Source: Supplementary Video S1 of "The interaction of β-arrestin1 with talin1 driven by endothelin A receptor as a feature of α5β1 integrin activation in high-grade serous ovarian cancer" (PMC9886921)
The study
The authors culture human ovarian cancer cells as spheroids, place them on a layer of human primary mesothelial cells (the cell type that lines abdominal organs), and test what endothelin-1, its receptor ETAR and the integrin α5β1 do in the interaction between the two.

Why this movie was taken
It is the untreated control of a live-imaging series; the other movies add endothelin-1 and/or inhibitors. One spheroid was transferred onto a mesothelial layer grown on fibronectin. Magenta is most likely the dye used to pre-label the mesothelial cells (probably CellTracker Deep Red); grey is transmitted light, probably phase contrast. The cancer cells are not described as labelled. The spheroid is probably SKOV3, but the paper is inconsistent and also names OVCA433 and patient-derived OV.GEM#20 cells. Methods state imaging every 30 min for 24 h; no clock or scale bar is visible in the supplied frames, and the exact span of this file is unsure.

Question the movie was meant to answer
Without added treatment, what happens over time to the spheroid and to the mesothelial layer beneath and around it?

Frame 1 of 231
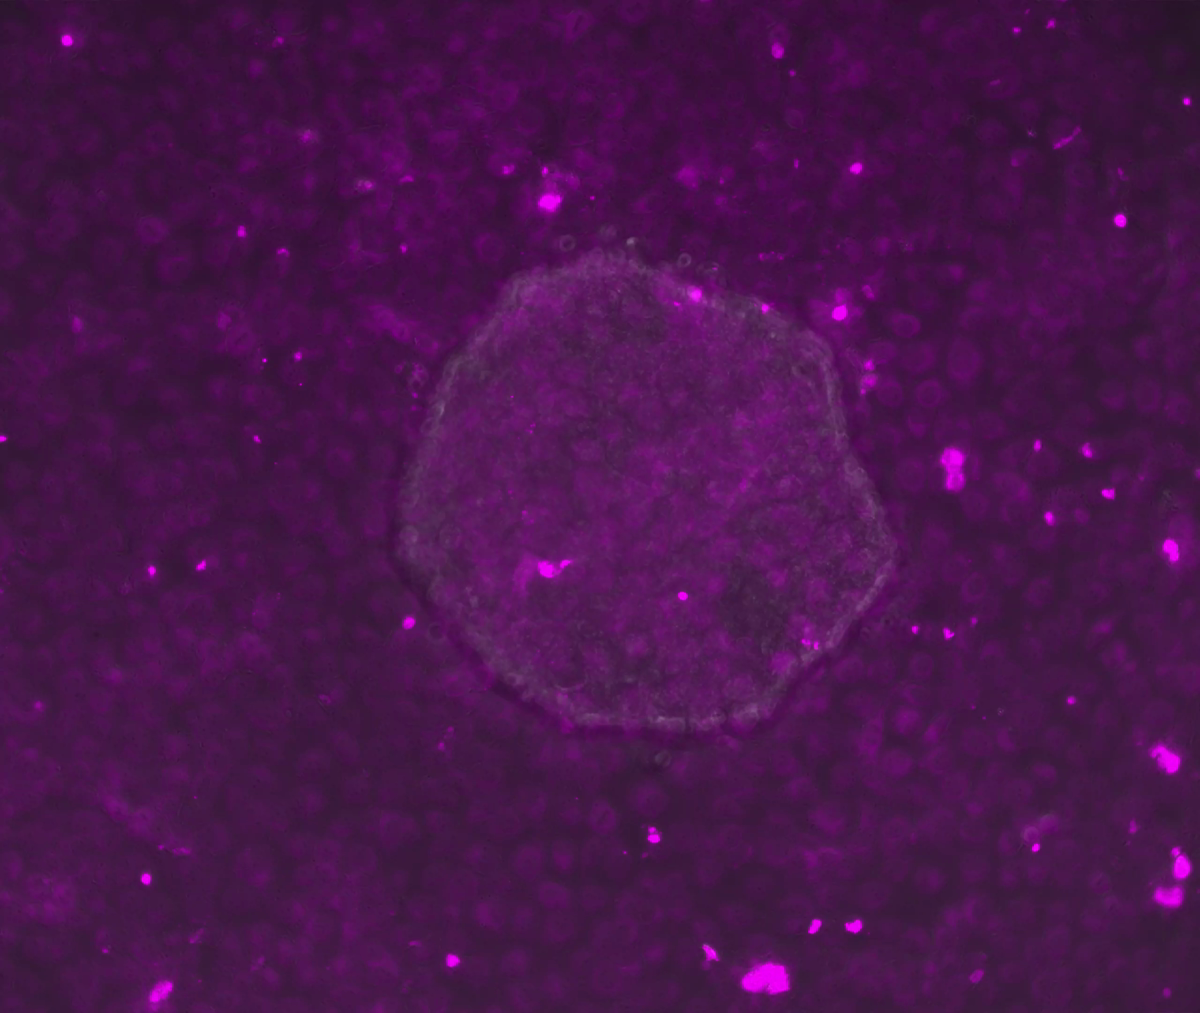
The system is an early step of peritoneal metastasis rebuilt in a dish: a cluster of ovarian cancer cells has settled on a mesothelial sheet, the lining that normally separates the abdominal cavity from the matrix beneath. Mesothelial cells hold this barrier through contacts with each other and integrin anchorage to matrix, here fibronectin. In other work, α5β1 is a main receptor holding SKOV3 cells to mesothelial cells (PMC10804625), and spheroid invasion depends on contractility, integrins and cadherins (PMC8672058). This control asks how far the cancer cells get without added endothelin-1, although they may still make their own ligand to act on ETAR.

At the start, the spheroid is still a cohesive aggregate: its cells are packed inside a sharp, slightly angular border, with only a few small round cells or fragments loose at its rim and no cells visibly migrating out. The mesothelium is confluent around it, and single dye-labelled mesothelial cells can also be made out beneath it, so the sheet still underlies most of the contact. One sharp-edged, dye-free gap about two cells wide, roughly 3% of the footprint, already interrupts it under the flank that ends in a point. Whether the spheroid opened this gap on landing or settled over an existing flaw cannot be told. The scattered, intensely labelled bodies are probably rounded or dying mesothelial cells and dye-laden debris, rather than evidence of attack by the spheroid.

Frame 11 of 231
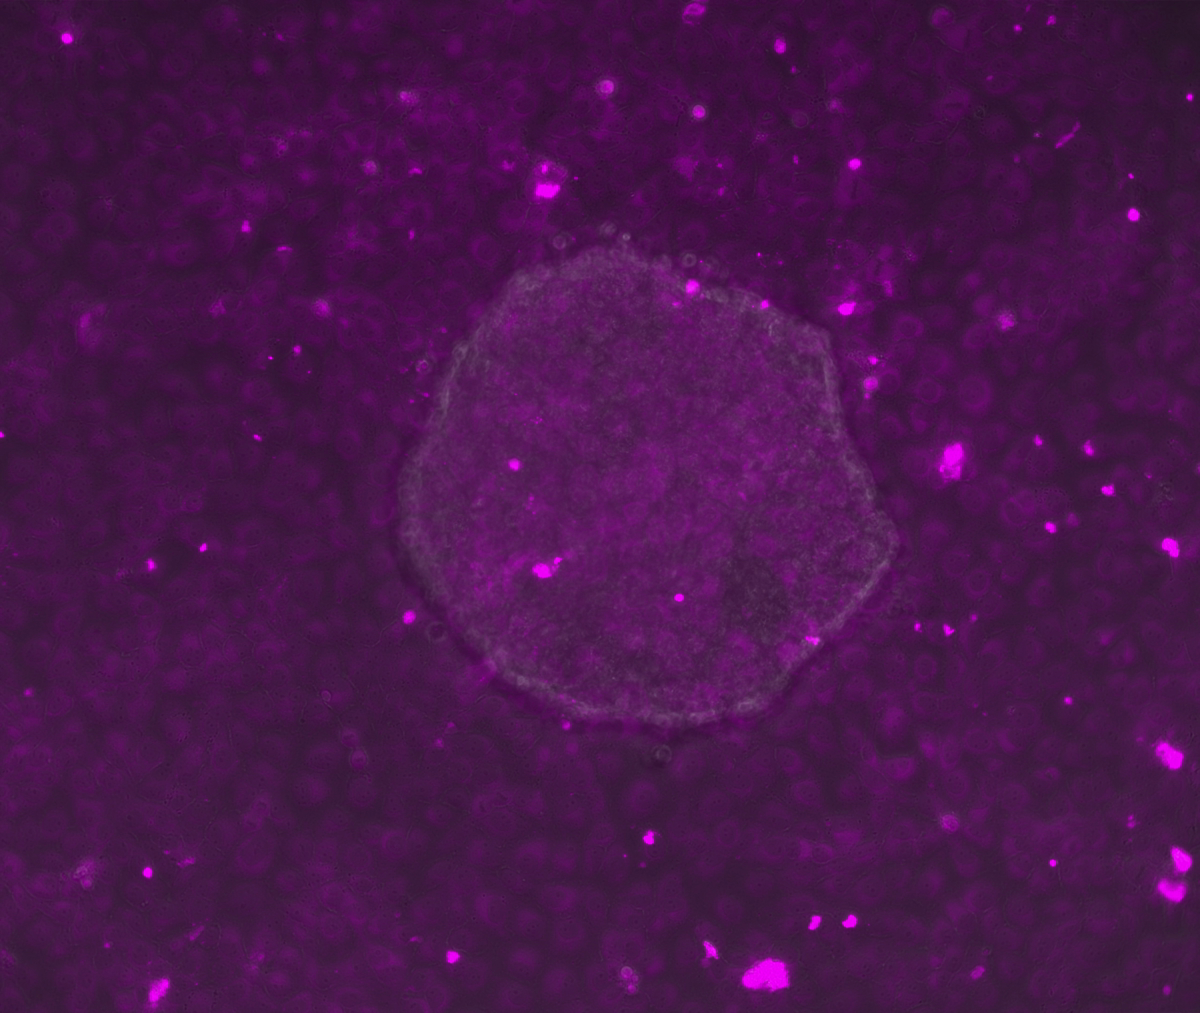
The spheroid is still in its attachment phase. Its footprint and angular border are almost unchanged, and no cells stream out onto the mesothelium. Only about an hour has passed. That is probably enough for integrins to begin engaging fibronectin and mesothelial surfaces, but too little for visible traction-driven spreading. The cancer cells' outlines have become harder to separate inside the aggregate, which could mean tighter cell–cell packing, although the focus has shifted slightly and would look the same.

The mesothelium keeps its cover beneath most of the spheroid and right up to its edge. The gap under the pointed flank is still sharply bounded and about the same size, so its margin is stable over this first hour. A few additional dye-bright round bodies have appeared, several well away from the spheroid and one over it. They are probably mesothelial cells rounding up or dye-laden debris settling. Their scatter argues for background turnover or handling stress rather than clearance, which should begin at the spheroid contact.

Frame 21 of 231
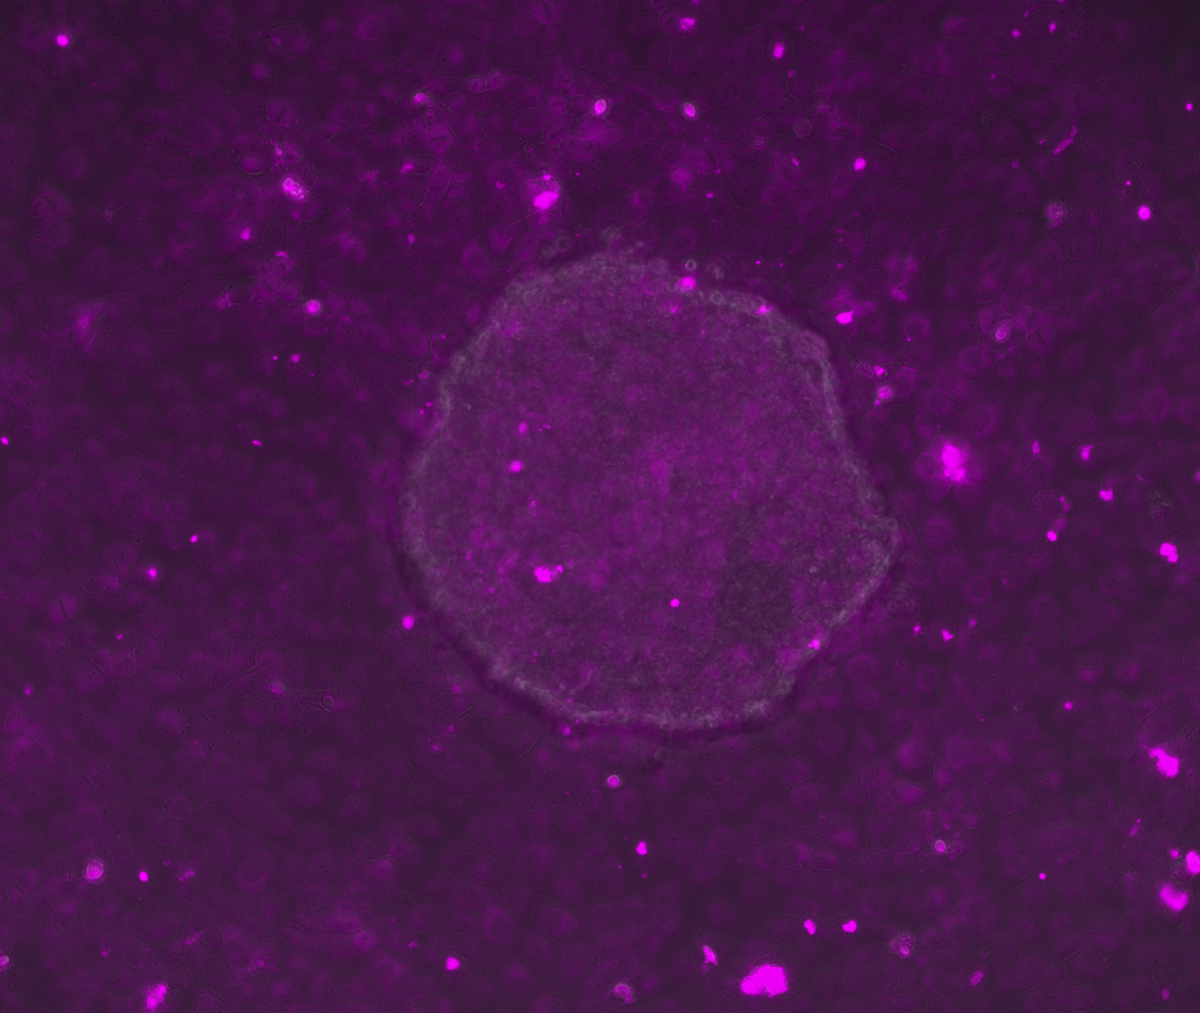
The mesothelium is opening slightly further beneath a spheroid that does not spread. Over the second hour the dye-free gap under the pointed flank becomes squarer and gains roughly a third to two-fifths in area, with mesothelial cells still packed around all of its sides. The bordering cells are probably retracting or being pulled aside, whether by cancer-cell traction or by tension within their own sheet. The spheroid's border has shifted only slightly, with a shallow dent on one flank, and no cells crawl out, so traction on the layer below has not enlarged its footprint.

Away from the spheroid, mesothelial cells change one at a time. A diffuse dye-labelled body has become compact and round, and a new bright, grainy one with a refractile rim has appeared. Both fit mesothelial cells losing adhesion and rounding up, perhaps dying, although mitotic rounding or drifting debris could look similar. Their distance from the spheroid favours background turnover, separate from the gap beneath it.

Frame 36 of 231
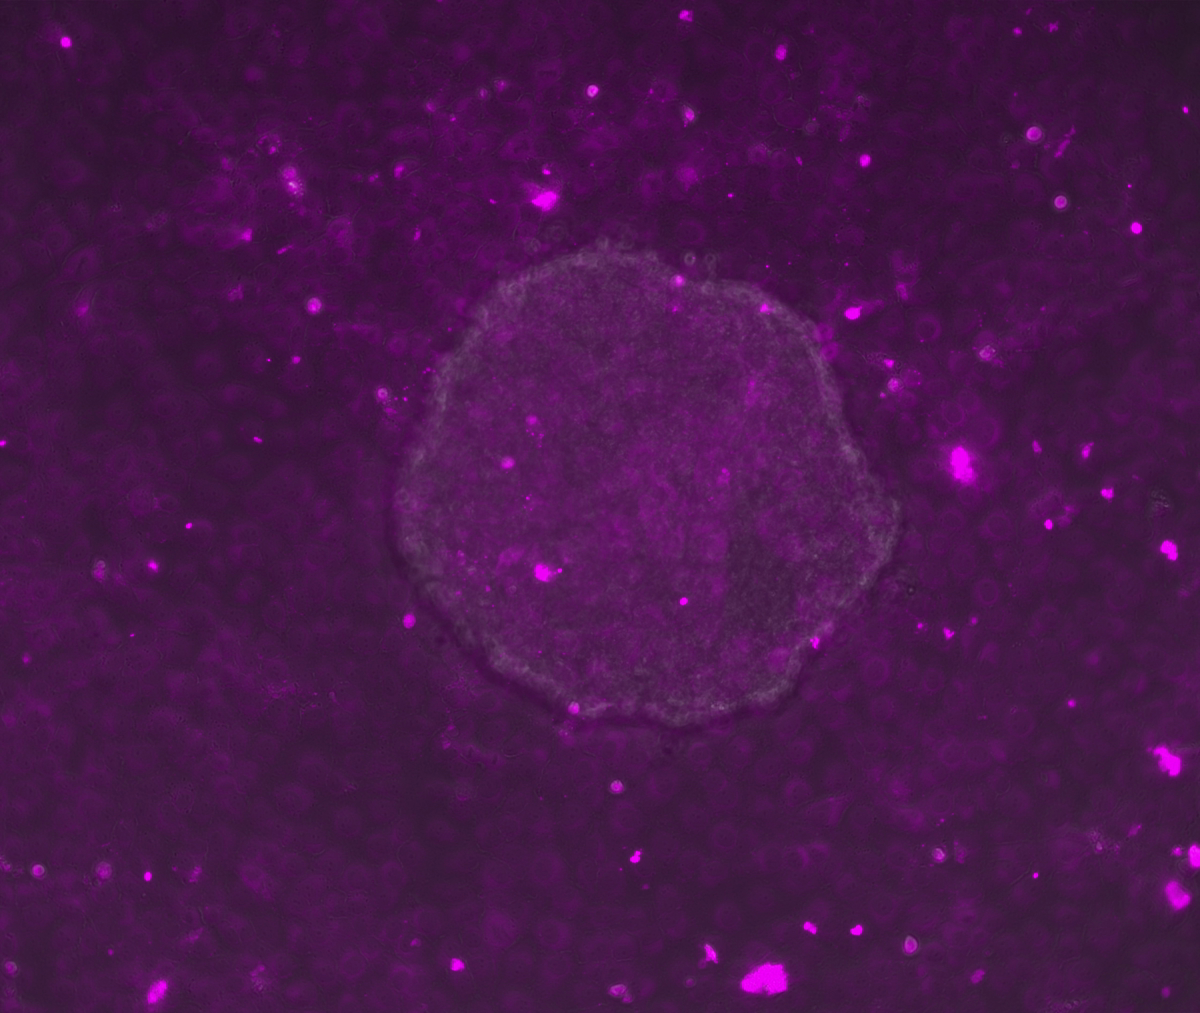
The spheroid is settling and smoothing its edge while the gap in the mesothelium below changes shape rather than growing. Its dented flank has moved slightly outward and the dent has mostly filled, while the pointed flank and lower edge have barely moved. Such uneven change over about an hour and a half probably reflects rim cells rearranging under cortical tension and beginning local adhesion, although slight flattening of the aggregate could look the same. No cells leave it. Beneath the pointed flank, the dye-free gap has lengthened and narrowed and lost about a tenth of its area. Its edges remain sharp, so it is still a real opening, and neighbouring mesothelial cells are probably able to spread or shift back into part of it.

Around the spheroid, single mesothelial cells remain active. A broadly spread, dye-bright cell near the upper right rim is drawing in its margins, leaving one short process that points away from the spheroid, so at least this one is probably a living, attached cell rather than debris. Farther out, another has changed from grainy to round with a refractile rim, and a similar one has appeared beside it, consistent with continuing detachment, death or division across the layer.

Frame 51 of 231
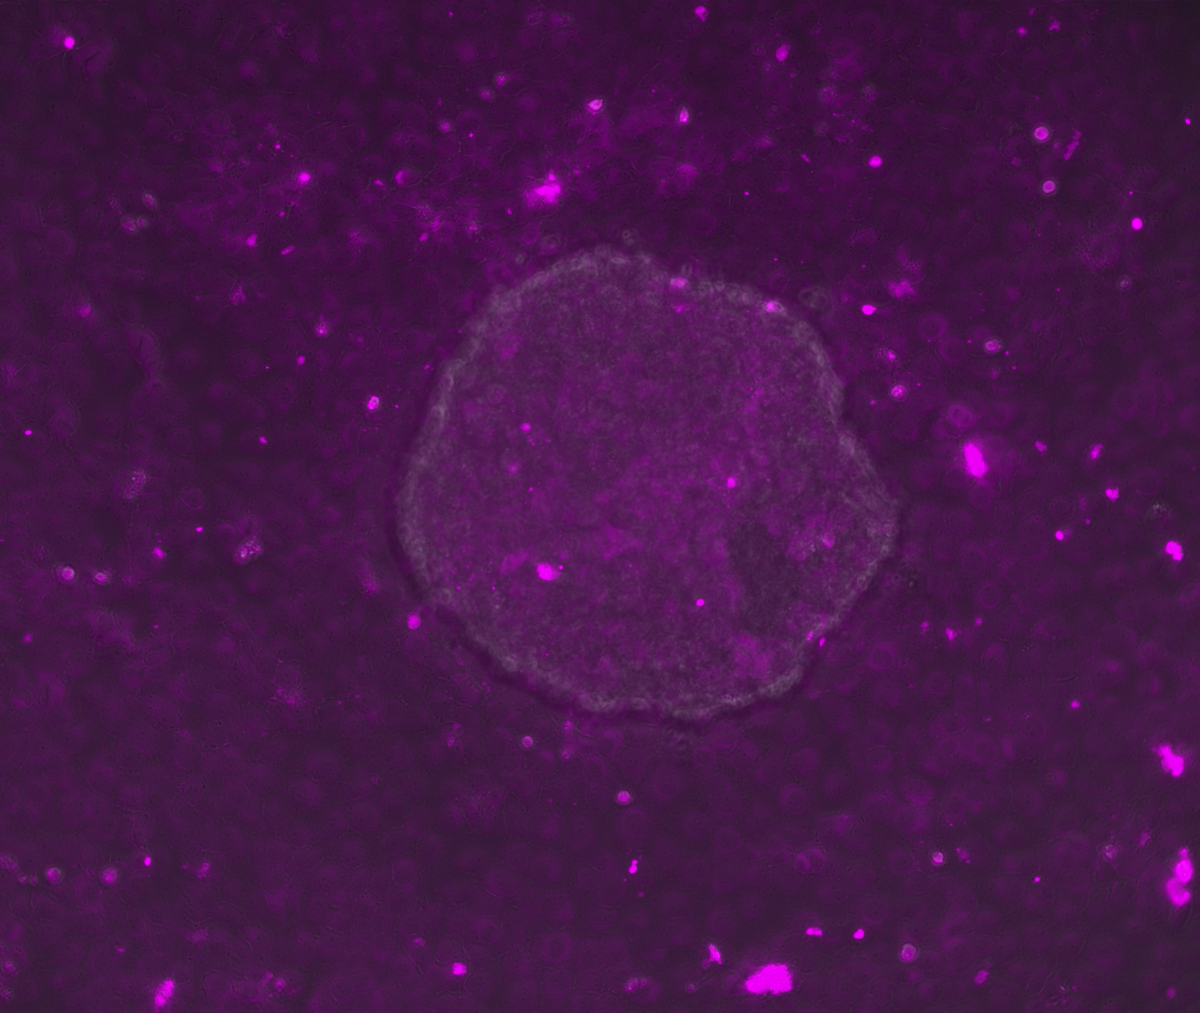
The mesothelium has neither closed nor widened the gap beneath the pointed flank, which suggests that the pulls opening it and the cells' capacity to refill it are nearly balanced. The opening is narrower and slightly smaller than before but still sharply edged, and it stays enclosed within the footprint. Dye-rich material has gathered between it and the spheroid's pointed rim. These are probably compacted or dying mesothelial cells, though dye-laden fragments would look alike.

The spheroid still holds its shape. Its overall footprint has hardly changed and no cells leave it. The upper right flank has sharpened into a shallow inward bend, so rim cells are probably still adjusting tension and contacts rather than advancing.

Farther out, grainy, dye-bearing bodies have appeared to the left of the spheroid, consistent with continuing cell rounding or death. The cell near the upper right rim is now compact, with its process largely withdrawn.

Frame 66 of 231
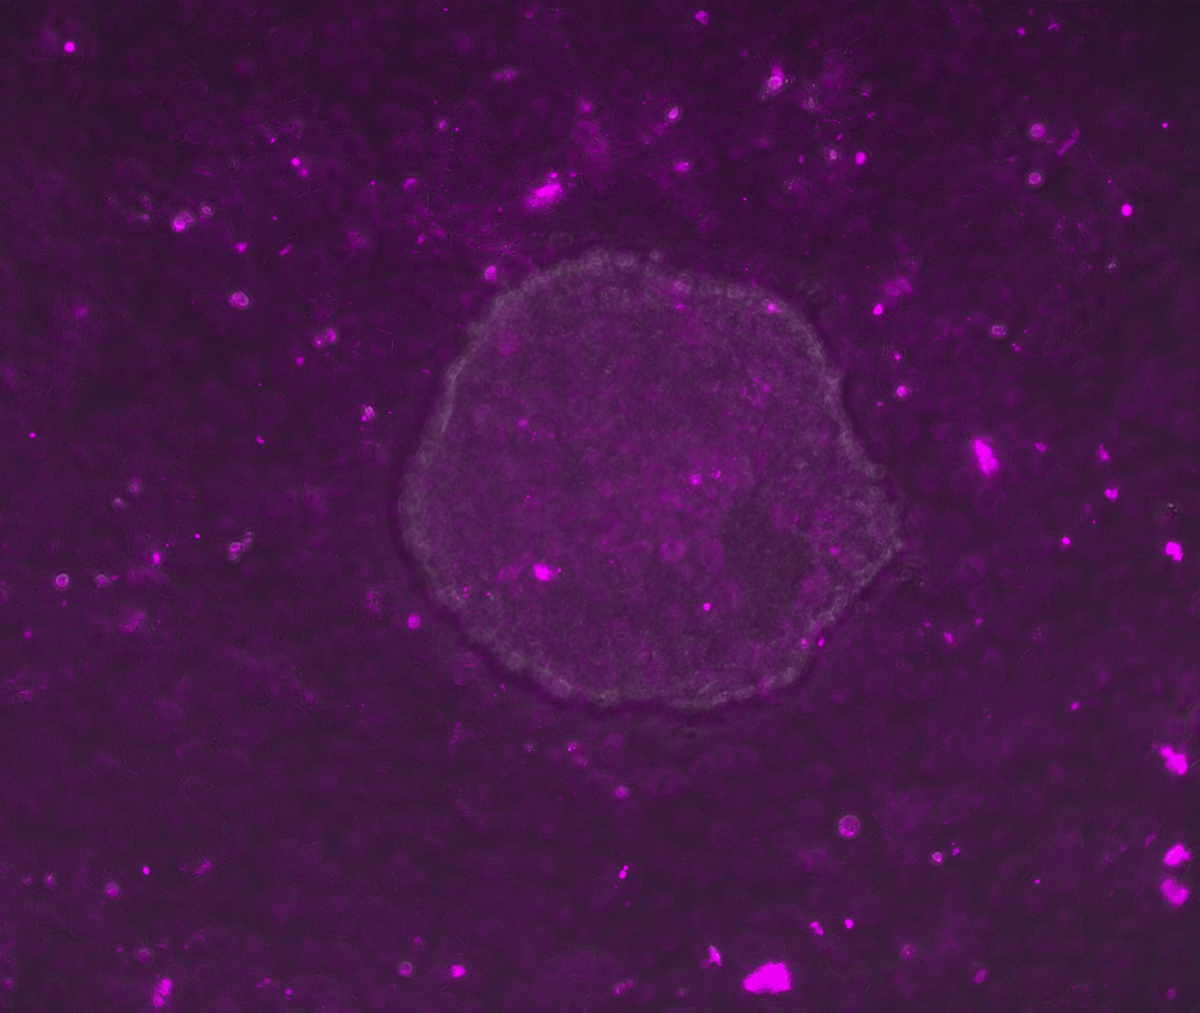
The mesothelium starts to give way again beneath the pointed flank. In about an hour and a half the dye-free gap gains roughly a third in area, mainly by extending a lobe toward the middle of the spheroid, past cells that stay in place on its rim side. Local growth into one stretch of its border fits a few mesothelial cells losing their contacts and retracting or being pulled aside, probably by cancer cells gripping the matrix or the cells next to the opening. The gap is still enclosed within the footprint.

The spheroid itself stays compact. Its tip has sharpened into a small projection and the upper right flank curves further inward, so tension along the rim is probably uneven, but no cell has left the aggregate.

Away from the contact, a large, smooth, dye-labelled cell with a refractile rim has appeared abruptly below and to the right of the spheroid and then stayed nearly in place. Mitotic rounding would fit, since a dying cell is often grainy or fragmented, but a detached cell settling from the medium is also possible; no division is visible.

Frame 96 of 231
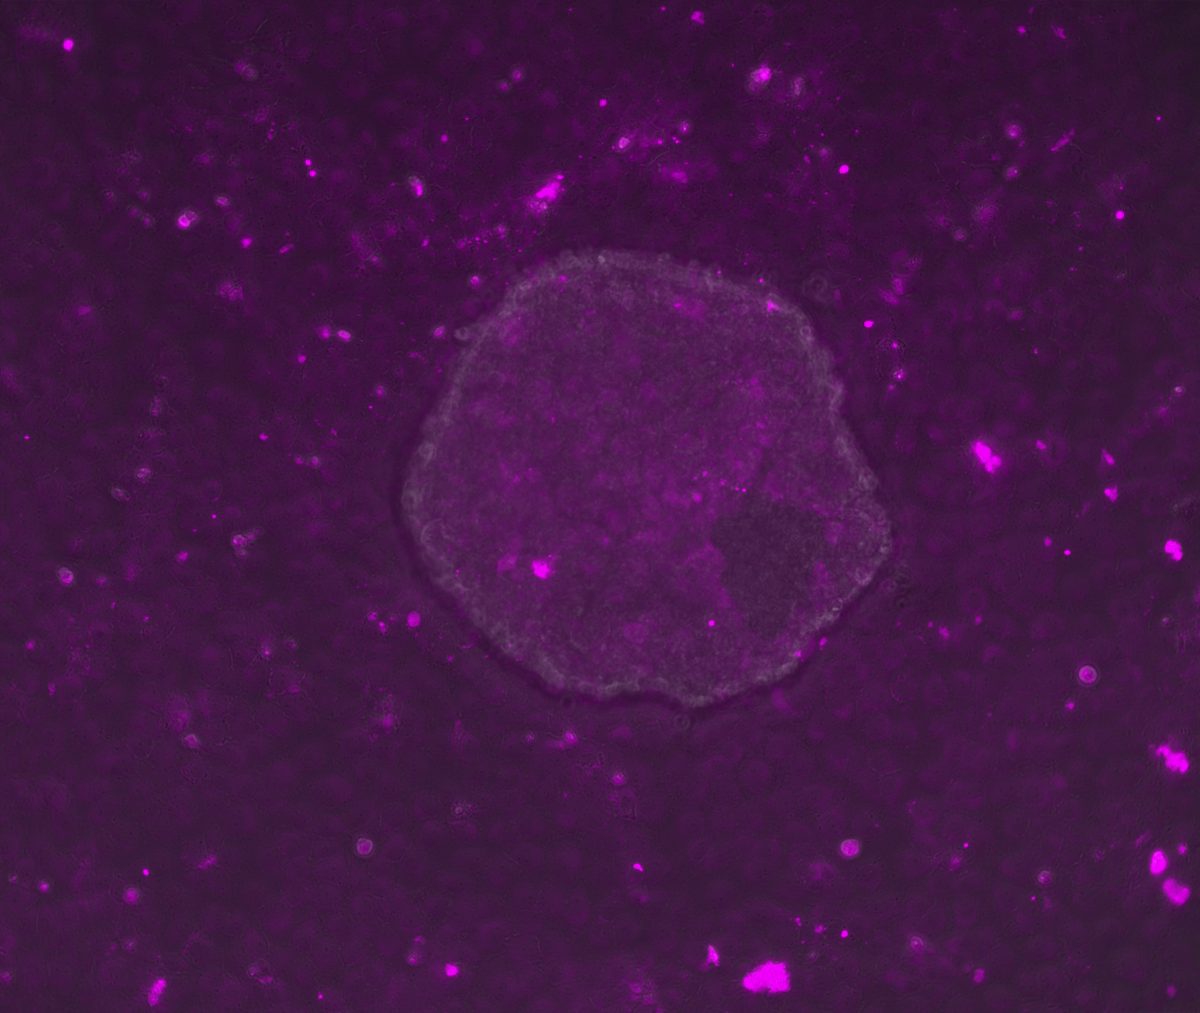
The mesothelium opens steadily from beneath the spheroid, before any outward spreading. Over three hours the dye-free gap grows by about another third, to roughly 6% of the footprint, and dye-rich material collects along its inner side. Its edge is sharp against cells that are still individually visible, so a thicker spheroid masking the dye is an unlikely explanation. Such gradual growth fits mesothelial cells losing contacts and retracting or being pulled aside by cancer-cell traction, although loss of dying cells could contribute. The gap is still enclosed within the footprint, and the footprint has not grown. The pointed tip has blunted and a shallow notch has formed in the lower edge.

Away from the contact, a round refractile cell between the spheroid and the far edge of the layer turns grainy and irregular and stays that way, which suggests blebbing during death. The earlier smooth sphere has persisted undivided for this whole interval and has shrunk slightly, making mitotic rounding unlikely there too.

